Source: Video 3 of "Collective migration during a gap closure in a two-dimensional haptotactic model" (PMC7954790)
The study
The authors photopattern fibronectin (FN, an adhesive protein) on flat glass in uniform or graded densities, grow sheets of MDCK (dog kidney epithelial) cells on it, and film cell-free gaps in the sheets to test how FN density and pattern shape affect them.

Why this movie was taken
It is the square-step version of the pattern, to compare with circular gradients and uniform coatings. FN density goes from about 340 ng/cm2 at the periphery to about 22 ng/cm2 in the central zone. The FN is not visible here. No drug treatment is stated. Single panel, greyscale transmitted light (the paper mentions DIC for a similar movie), no fluorescent marker. The printed clock runs from 0 to 1140 min; the methods say one image every 2 min, but the file holds only about 75 distinct images. The white scale bar is unlabelled; it is about 100 µm if the square pattern is 764 µm wide, as for the circular gradient. The identification rests on file order and the supplement's list.

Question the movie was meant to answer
How do the gap and the cells around it behave over time on a square-step FN pattern?

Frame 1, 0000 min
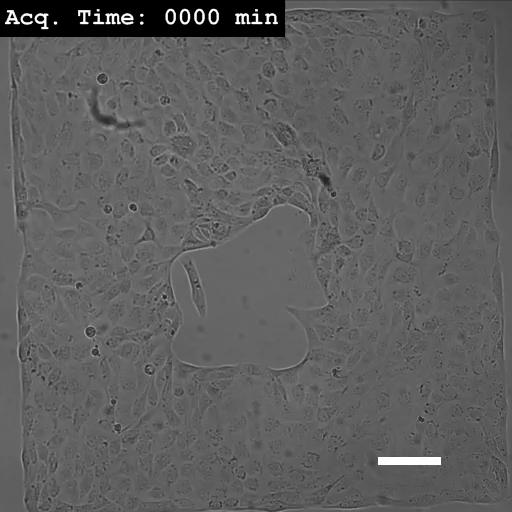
The MDCK sheet is a confluent epithelium confined to a square fibronectin island, with one cell-free gap near its middle. MDCK cells grip fibronectin through integrins and hold their neighbours through E-cadherin junctions coupled to actomyosin. In other epithelia, cells close such gaps by crawling with lamellipodia, which needs adhesion, and by tightening a multicellular actin cable, which can bridge poorly adhesive ground. Contractile tension within the sheet can also pull a gap wider. Dropping fibronectin about fifteen-fold in the central zone tests which side wins where anchorage is weak.

The sheet already shows two kinds of margin around a gap roughly 250 µm across, which probably lies largely over the low-density zone, although the fibronectin is not visible. The lower border forms smooth, sharply outlined arcs bowed into the tissue between anchored points, and cells along the upper margin are stretched parallel to it. Both suggest line tension, probably from actomyosin; in other MDCK gaps such concave edges carry actin bundles (PMC12527913). On the right margin, by contrast, cells above a pointed process spread a thin, faint sheet roughly 30-40 µm ahead of their bodies, probably a lamellipodium. A lone spindle-shaped cell also lies inside the gap, so the bare surface supports at least some attachment. Cells at the island's outer border align along it, as confinement predicts. Whether the gap is closing or opening cannot be told from one frame.

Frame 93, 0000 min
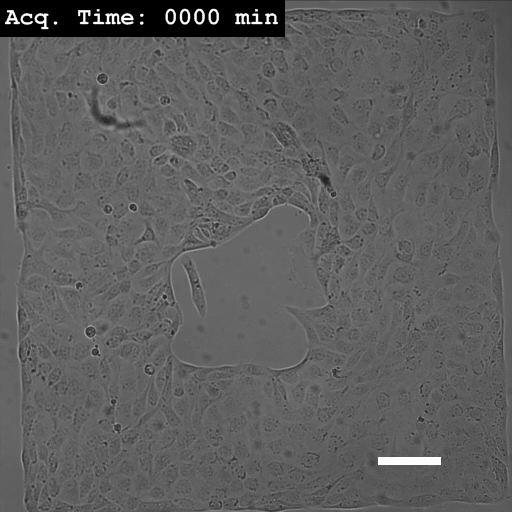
The sheet has not visibly changed, because no experimental time has passed: the clock still reads 0 min, and the gap margin, the pointed process on its right side and the lone spindle-shaped cell inside it all keep the same shape and place. This is the opening moment held on screen, so the stillness does not show that the tissue is at mechanical balance or that the low-fibronectin zone has stalled the margin. Whether crawling, cable tightening or pulling by the surrounding sheet wins can only be judged once the clock advances.

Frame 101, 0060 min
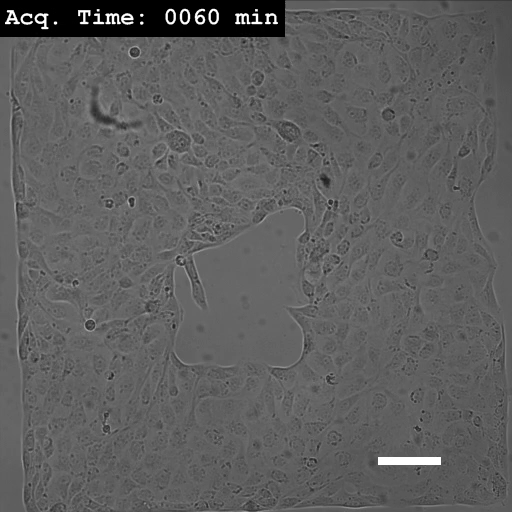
The sheet has narrowed the gap slightly over this hour, mostly by crawling on the right. Cell bodies above the pointed process moved inward by roughly 25 µm, and the thin, faint sheet ahead of them also advanced by roughly 20 µm, as expected of a working lamellipodium that the cells behind it follow. The process tip itself held its place, probably at an adhesion site, while the edge beside it caught up; in other epithelial gaps, protruding regions likewise stall until their neighbours draw level (PMC4510701). The lower arc and left margin barely moved, so the margin is not yet tightening evenly as a single purse-string would.

The lone spindle-shaped cell shifted upward and now touches the upper margin, bridging into the gap; whether it has formed E-cadherin junctions there cannot be seen.

The sheet's outer right border, meanwhile, has pulled inward by up to about 30 µm, into concave arcs between anchored points. Tissue tension has therefore locally overcome attachment even at the nominally high-fibronectin periphery. Because both edges on this side moved toward the gap, tissue shifting inward may add to the crawling.

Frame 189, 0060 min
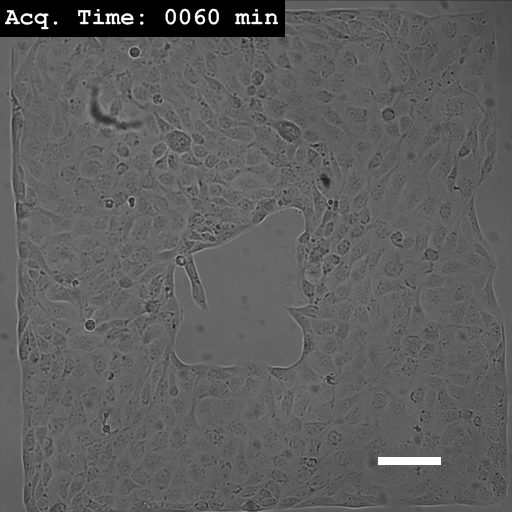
The sheet has not moved, because no experimental time has passed: the clock still reads 60 min, and the gap margin, the spindle-shaped cell touching its upper border, the pointed process on the right and the retracted outer right edge are all where they were. This is one time point held on screen, so the stillness does not mean that closure has paused or that tension and adhesion have come into balance. It adds no evidence for choosing between margin cells crawling and the tissue shifting inward as its outer right border detaches. The next time point that differs will have to show whether the gap keeps narrowing or whether tension in the sheet reopens it.

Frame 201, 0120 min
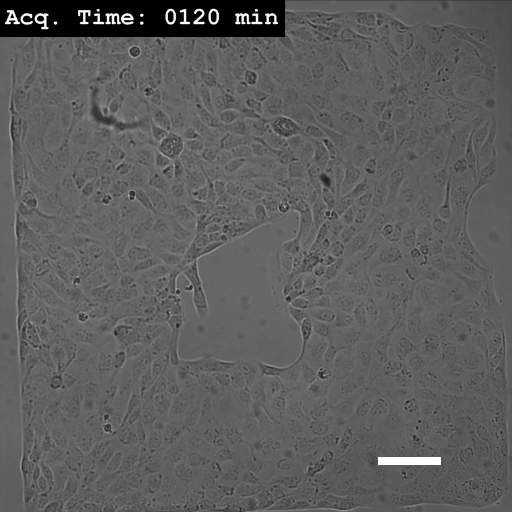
The gap keeps closing, again mainly from the right. Cell bodies above the former pointed process advanced roughly 25 µm, drawing level with its tip, so the spike is now absorbed into a broader front. The thin, faint sheet ahead of them gained only about 10 µm, so cell bodies are filling the ground their lamellipodium had already covered. Crawling therefore leads on this side, and the bare surface still offers usable anchorage there.

The outer right border also pulled about another 10-15 µm inward, far less than the cell bodies gained, so passive shifting of the tissue could explain only part of the advance.

Elsewhere the gap's edges moved little. The upper margin stays taut, and the lower-right arc remains smooth and nearly stationary, as expected of a tensed edge that is not protruding, though no actin is visible.

The spindle-shaped cell is now broadly joined to the upper margin and still reaches down into the gap. A small pocket separates it from the left margin, which could now close by local bridging.

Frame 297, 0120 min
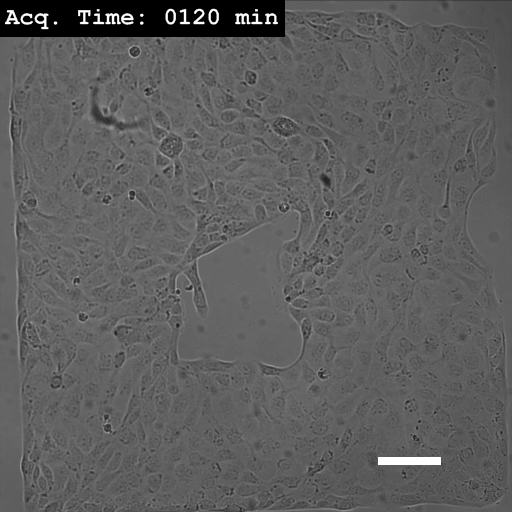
The sheet has not changed, because no experimental time has passed: the clock still reads 120 min, and the advancing right margin with its thin, faint leading sheet, the taut upper edge, the spindle-shaped cell reaching into the gap and the concave outer right border are all as they were. The same time point is being held on screen, so the stillness does not mean that the front has stalled on low fibronectin.

It also cannot show whether the leading sheet, which gained little ground over the past hour, is slowing as its cell bodies catch up or is about to extend again. The next time point that differs should show whether the right margin keeps crawling, and whether the small pocket between the spindle-shaped cell and the left margin closes by bridging or is pulled open by tension.

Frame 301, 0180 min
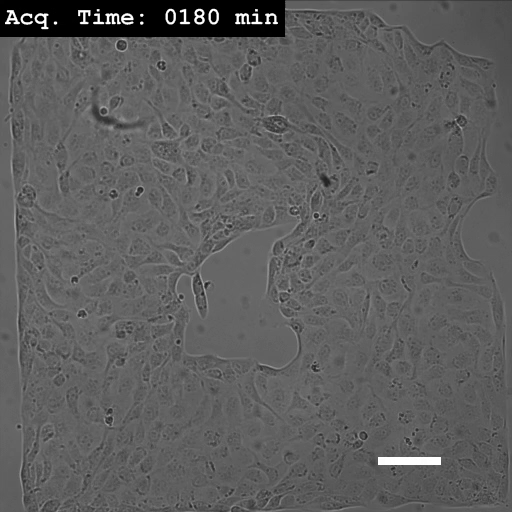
The sheet keeps closing the gap from its right side, but crawling has shifted along that margin. Cell bodies on the upper right advanced roughly another 25 µm and now fill the ground their lamellipodium covered at 120 min, leaving a smooth, sharply outlined edge with little sheet ahead of it, as a tensed margin would look. Just below, a new thin, faint sheet, probably a lamellipodium, spreads from the margin above the lower-right arc. The upper right corner has also filled in by about 15-20 µm and the left margin gained about 10 µm, but the lower-right arc itself has hardly moved. Closure is therefore still led by local protrusion, not an even purse-string.

The spindle-shaped cell now hangs from the upper margin by a narrow neck, so the joint I called broad has thinned, and the pocket beside it remains open.

Meanwhile the island's upper right corner has retracted by up to about 40 µm into scallops between anchored points, while the older outer concavity barely deepened. Tension is probably now peeling attachments at new sites, letting tissue shift inward as the front crawls.

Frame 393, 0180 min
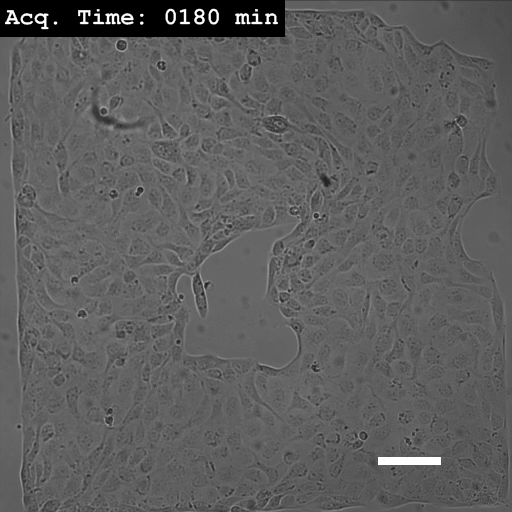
The sheet has not changed, because no experimental time has passed: the clock still reads 180 min, and the right margin, the smooth lower-right arc, the spindle-shaped cell on its narrow neck and the scalloped upper right corner of the island all keep their shape and place. This is one time point held on screen, so the stillness does not show that the crawling front has run out of anchorage or that the peeling outer attachments have stabilised.

It also leaves two questions open. The narrow neck could be a junction about to give way under tension or one that will draw the spindle-shaped cell into the upper margin. The new retraction at the island's corner could feed tissue toward the gap, or it could relieve tension without helping closure. Only the next time point that differs can separate these.

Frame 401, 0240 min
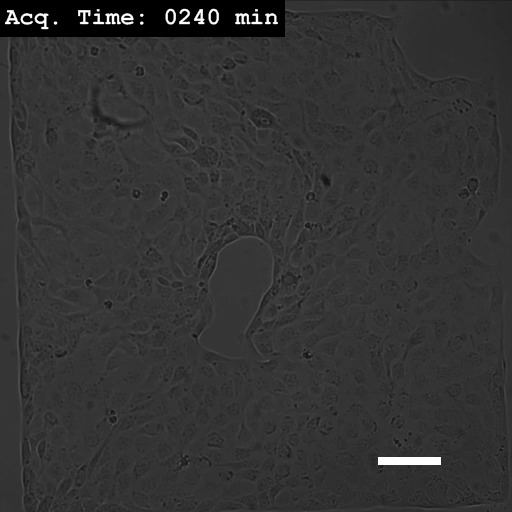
The sheet has sped up closure, and the front that leads it has changed. The gap has lost nearly half its area in this hour. The lower-right arc, nearly stationary until now, has been replaced by tissue up to about 75 µm farther in, while the upper right margin that had been crawling hardly moved. The faint sheet that lay just above the arc at 180 min makes crawling across its mouth likely: a strand now joins the right margin to the lower edge, leaving only a narrow slit behind it. The arc's anchors may also have let go, and hourly sampling cannot separate the two.

The upper margin has rounded into a smooth arc and the left margin has advanced about 25-50 µm, so closure is now more purse-string-like, though the lower edge barely moved. The pocket has closed, and an elongated cell in the upper left margin is probably the spindle-shaped cell, now incorporated.

The island's upper right corner peeled back about another 50 µm, but the right border below it re-spread by roughly 20-30 µm. Inward shift of that border therefore cannot explain the closure.

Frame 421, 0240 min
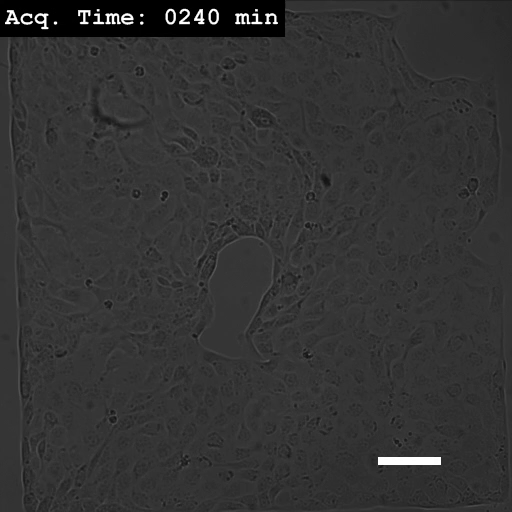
The sheet has not changed, because no experimental time has passed: the clock still reads 240 min, and the rounded upper margin, the swept-in lower-right margin, the elongated cell in the upper left margin and the peeled upper right corner of the island all keep their shape and place. The same time point is being held on screen, so the stillness does not mean that the fast closure of the past hour has stalled.

It also cannot show whether the margin is now under even, cable-like tension. The smooth upper arc fits that idea, but the lower end of the gap still has sharp corners, where the side margins meet the nearly stationary lower edge. If a shared cable dominates, those corners should round off as the gap shrinks. If neighbouring margins are instead joining cell to cell, the corners should stay sharp and close up like a zip.

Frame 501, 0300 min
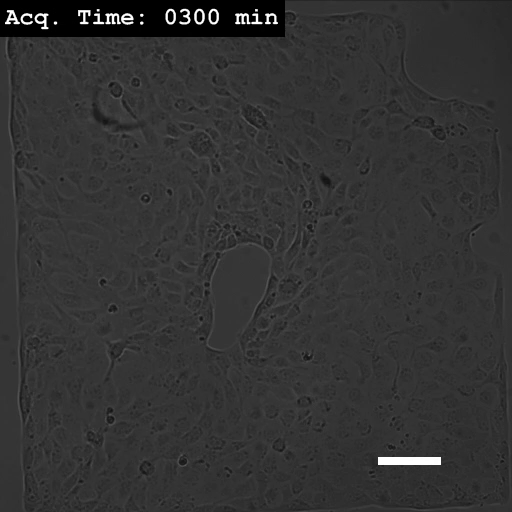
The sheet is still closing the gap but has slowed, taking roughly a fifth of the remaining area against nearly half in the previous hour. Most of the gain is at the lower end. The narrow slit at the lower-right corner has closed and cells now occupy it, while the lower-left corner moved inward only about 15 µm and stays angular. This favours neighbouring margins joining there, probably by crawling and new cell contacts. However, the gap's outline is smoother overall, so a cable may act as well.

The upper margin descended only about 10 µm, with small, crowded cells behind it. Two large granular cells farther back shifted about 15-20 µm, neither of them toward the gap, so tissue on that side is not moving inward as a block.

The island's upper right notch peeled down another 25-35 µm, while cells along its left side re-spread outward by about 15-20 µm. Outer attachment is therefore being lost and regained locally, without a matching advance of the nearest gap margin.

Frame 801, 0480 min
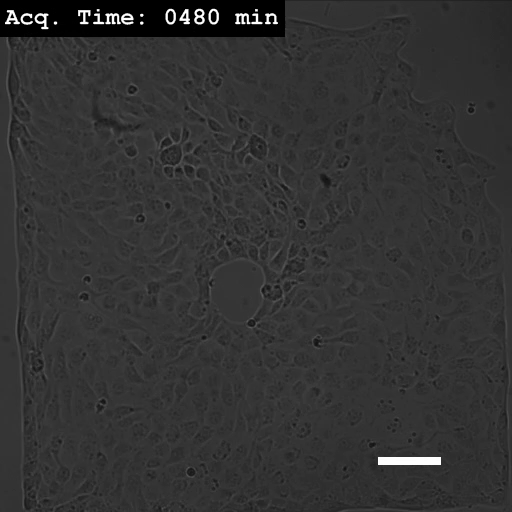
The sheet has closed another 40-45% of the gap in three hours, so closure continues but more slowly than at 180-240 min. The gap shortened along its long axis from about 170 to 105 µm while its width hardly changed. The upper margin made most of its roughly 25 µm advance in the first hour. The lower margin, previously sluggish, then rose about 45 µm overall.

Its corners were still angular at 360 min but have now rounded into a nearly circular outline. By the test I set at 240 min, this favours shared line tension, probably an actomyosin cable pulling hardest at the curved ends. Cells pointing radially toward the lower margin could equally be crawling.

Behind the upper margin, small, sharply outlined cells have crowded into a rosette around one large granular cell. This suggests local compaction; extrusion is possible but not seen.

Outside, the right-border notch has re-spread by about 50 µm, while the upper right corner peeled farther down, up to 85 µm, so anchorage remains patchy.

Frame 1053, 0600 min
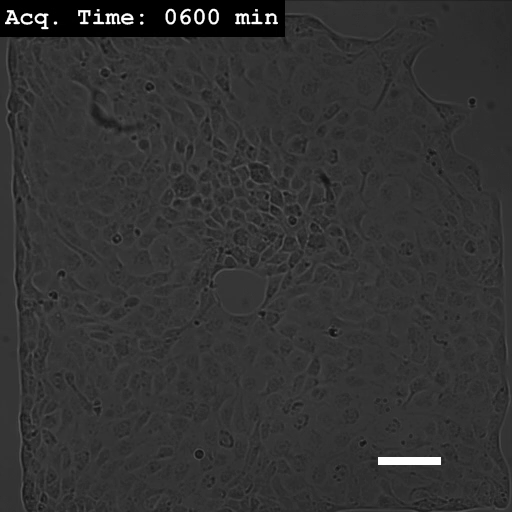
The sheet closes about another 30% of the gap in two hours, at a steady pace, and tissue flow now contributes. The two large granular cells above the gap moved roughly 40-50 µm toward it, while the upper margin advanced only about 17 µm. The tissue between them was therefore compressed, and its cells form a tight cobblestone. They may be pushing the margin, or piling up behind an edge that resists on weak anchorage.

The lower margin rose about 13 µm, but the width stayed near 85-90 µm. The gap was nearly round at 540 min, yet kept shortening only along that axis, leaving a flattened top. This weakens my reading of an evenly tensed, shared cable; side cells, some stretched along the margin, may be holding the width.

The rosette has loosened, and its granular cell remains in the sheet, so extrusion looks less likely.

Outside, the upper right corner thinned to a neck between deepening concavities, so attachments are still failing there.

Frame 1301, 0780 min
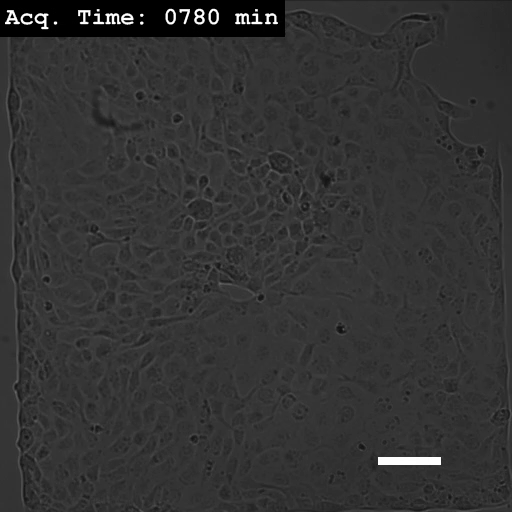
The sheet has brought the gap close to sealing, removing roughly 80% of the remaining area in three hours without slowing at the end. The upper and lower margins each advanced about 20-25 µm. The width held until 660 min, then fell from about 87 to 60 µm, mostly from the right. The near-stable width I described has therefore given way, and a lens-shaped slit remains. Its pointed right corner suggests that opposing margins are joining there, rather than shrinking as an even ring. Elongated cells along the upper margin still fit line tension, and low-contrast crawling cannot be excluded.

Tissue flow is no longer uniform: the left granular cell moved about 40 µm, mostly down toward the gap, while the right one moved about 35-40 µm sideways and away. The cobblestone between them is therefore being stretched sideways, yet between the left granular cell and a vacuolated cell near the margin it shortened from about 120 to 95 µm. Its cells stay crowded, so compression from above may still help the margin on the left but probably not on the right.

Outside, the right-border notch partly re-spread, but the upper corner still hangs by a narrow neck.

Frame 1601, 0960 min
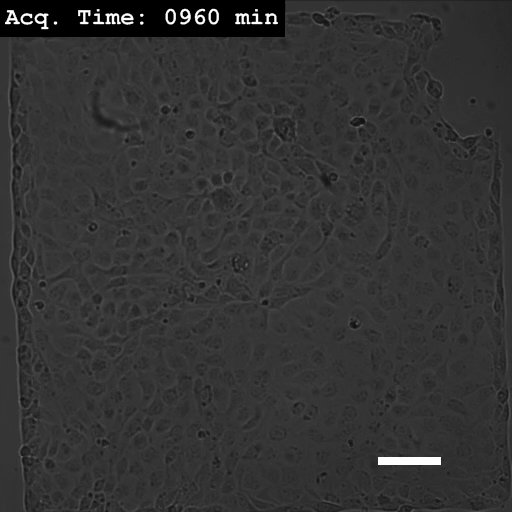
The sheet has sealed its gap and is now relaxing around the closure site. Only a hairline slit remained at 840 min, and by 960 min cells meet across it with no bare patch visible, so any low-fibronectin ground under the gap delayed closure at most. The slit flattened into a line rather than shrinking to a point, which supports opposing margins joining in the last step. Elongated cells still converge on a small dark body where the slit's right corner lay, perhaps a dead cell or debris, suggesting residual tension along the new seam.

Behind the former upper margin, crowded cells have spread. The right granular cell moved steadily about 50 µm away from the seam, and the left one first backed off about 20 µm, then slid sideways. Probably the compressed tissue is re-expanding.

At the island's upper right, cells have re-covered the top-edge concavity, but the bays below have merged into one and some cells there have rounded, so outer anchorage remains unstable.

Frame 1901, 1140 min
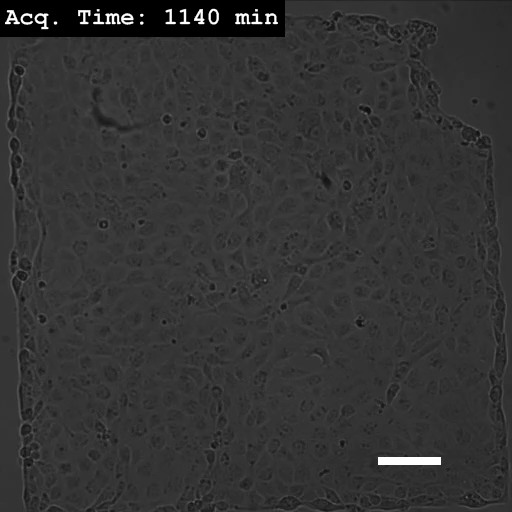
The sheet keeps its former gap sealed for these three hours while the tissue above the seam re-expands. The left granular cell moved about 50 µm away from the seam, while the vacuolated cell nearer the seam moved about 40 µm toward it, so the tissue between them lengthened from roughly 110 to 170 µm. Crowded cells there have lost their sharp outlines and the right granular cell has faded, probably through flattening, although focus could contribute. Elongated cells still radiated from the dark body at 1020 and 1080 min and loosened only by 1140 min, while the body drifted about 30 µm, so residual seam tension has probably eased late.

At the island's upper right, cells re-spread the lower bay outward by about 25-30 µm, straightening its edge, but the corner stays bare. On the left border, a bowed line sets off a pale strip that widened from 1020 min onward. Nuclei are visible inside it, so flat, spread cells probably fill it rather than bare glass, next to border cells that have rounded up. The central closure therefore holds on this pattern, while the outer border keeps remodelling.

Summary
MDCK cells hold together as a sheet through cell-cell junctions, grip fibronectin through integrins, and close gaps by crawling and, in other epithelia, by actin-cable tension. Here a sheet on a square island began with an irregular gap roughly 250 µm across. From 0 to 180 min the right margin led behind a thin, faint sheet, probably a lamellipodium, present from the start. Between 180 and 240 min cells filled the lower-right bay, probably partly by bridging it, and the gap lost nearly half its area. Closure then slowed: little more than a third of the starting area was left at 240 min, yet it took about another ten hours to close. By 480 min the gap was nearly round, about 85 by 105 µm, which suggests shared line tension. It flattened into a lens by 780 min and a hairline at 840 min, and was sealed by 960 min, so opposing margins probably joined last. Cells crowded above the gap, then re-expanded, and the seam relaxed only by 1140 min. Meanwhile the outer right border peeled and partly re-spread, and the upper right corner remained bare.

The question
The gap closed completely and stayed closed, so the movie answers clearly what this gap did: it narrowed at 120, 240 and 480 min, sealed by 960 min and remained sealed at 1140 min. Surrounding cells advanced unevenly, aligned along the margin, crowded, then relaxed. The gap did not enlarge at any sampled time, and its outline did not settle into a square. What fibronectin contributed is answered only partly. The step is invisible, so I cannot tell when margins crossed it. In the companion movies, gaps of roughly similar starting size sealed at about 200 min on the dense uniform coating, 255-270 min on a uniform 19 ng/cm2 coating and 280-290 min on the circular gradient. This one was three to four times slower by its printed clock, and low density alone does not explain that, because the uniform low coating closed fast. With one gap per condition the step cannot be blamed either. MDCK cells elsewhere failed to close a 100 µm non-adhesive gap even in about 40 h (PMC4309897), so the ground here was probably adhesive enough to crawl on. Crawling and cable tension were not separated.

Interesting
1. The sheet lost its outer upper right corner, nominally over high fibronectin, while closing its central gap (180 to 480 min). Tension may exceed anchorage at corners, or coating there may be faulty. The retraction is certain, its cause is not. Test with labelled fibronectin and traction force microscopy on a soft patterned gel.

2. The margin changed character, from local protrusion to a round gap to a slit (0 to 180, 480, 780 min), and slowed after 240 min. Different mechanisms may dominate as the gap shrinks, or the margins may then have reached weaker ground. I am confident of the shapes, but only moderately of the mechanisms. Test with labelled fibronectin, live actin and myosin reporters, laser cuts of the margin, and Rac or Arp2/3 inhibition.

3. Border cells were flat and elongated at 0 min but form a beaded, rounded rim along much of the outer edge at 1140 min. Rounded border cells also appear on the circular-gradient island by the end of its film, so this is not peculiar to the step. It could be crowding at a confined edge, weakened attachment or dying cells. The rounding is clear, its meaning is uncertain. Test with confocal height measurements, paxillin staining and a caspase reporter.

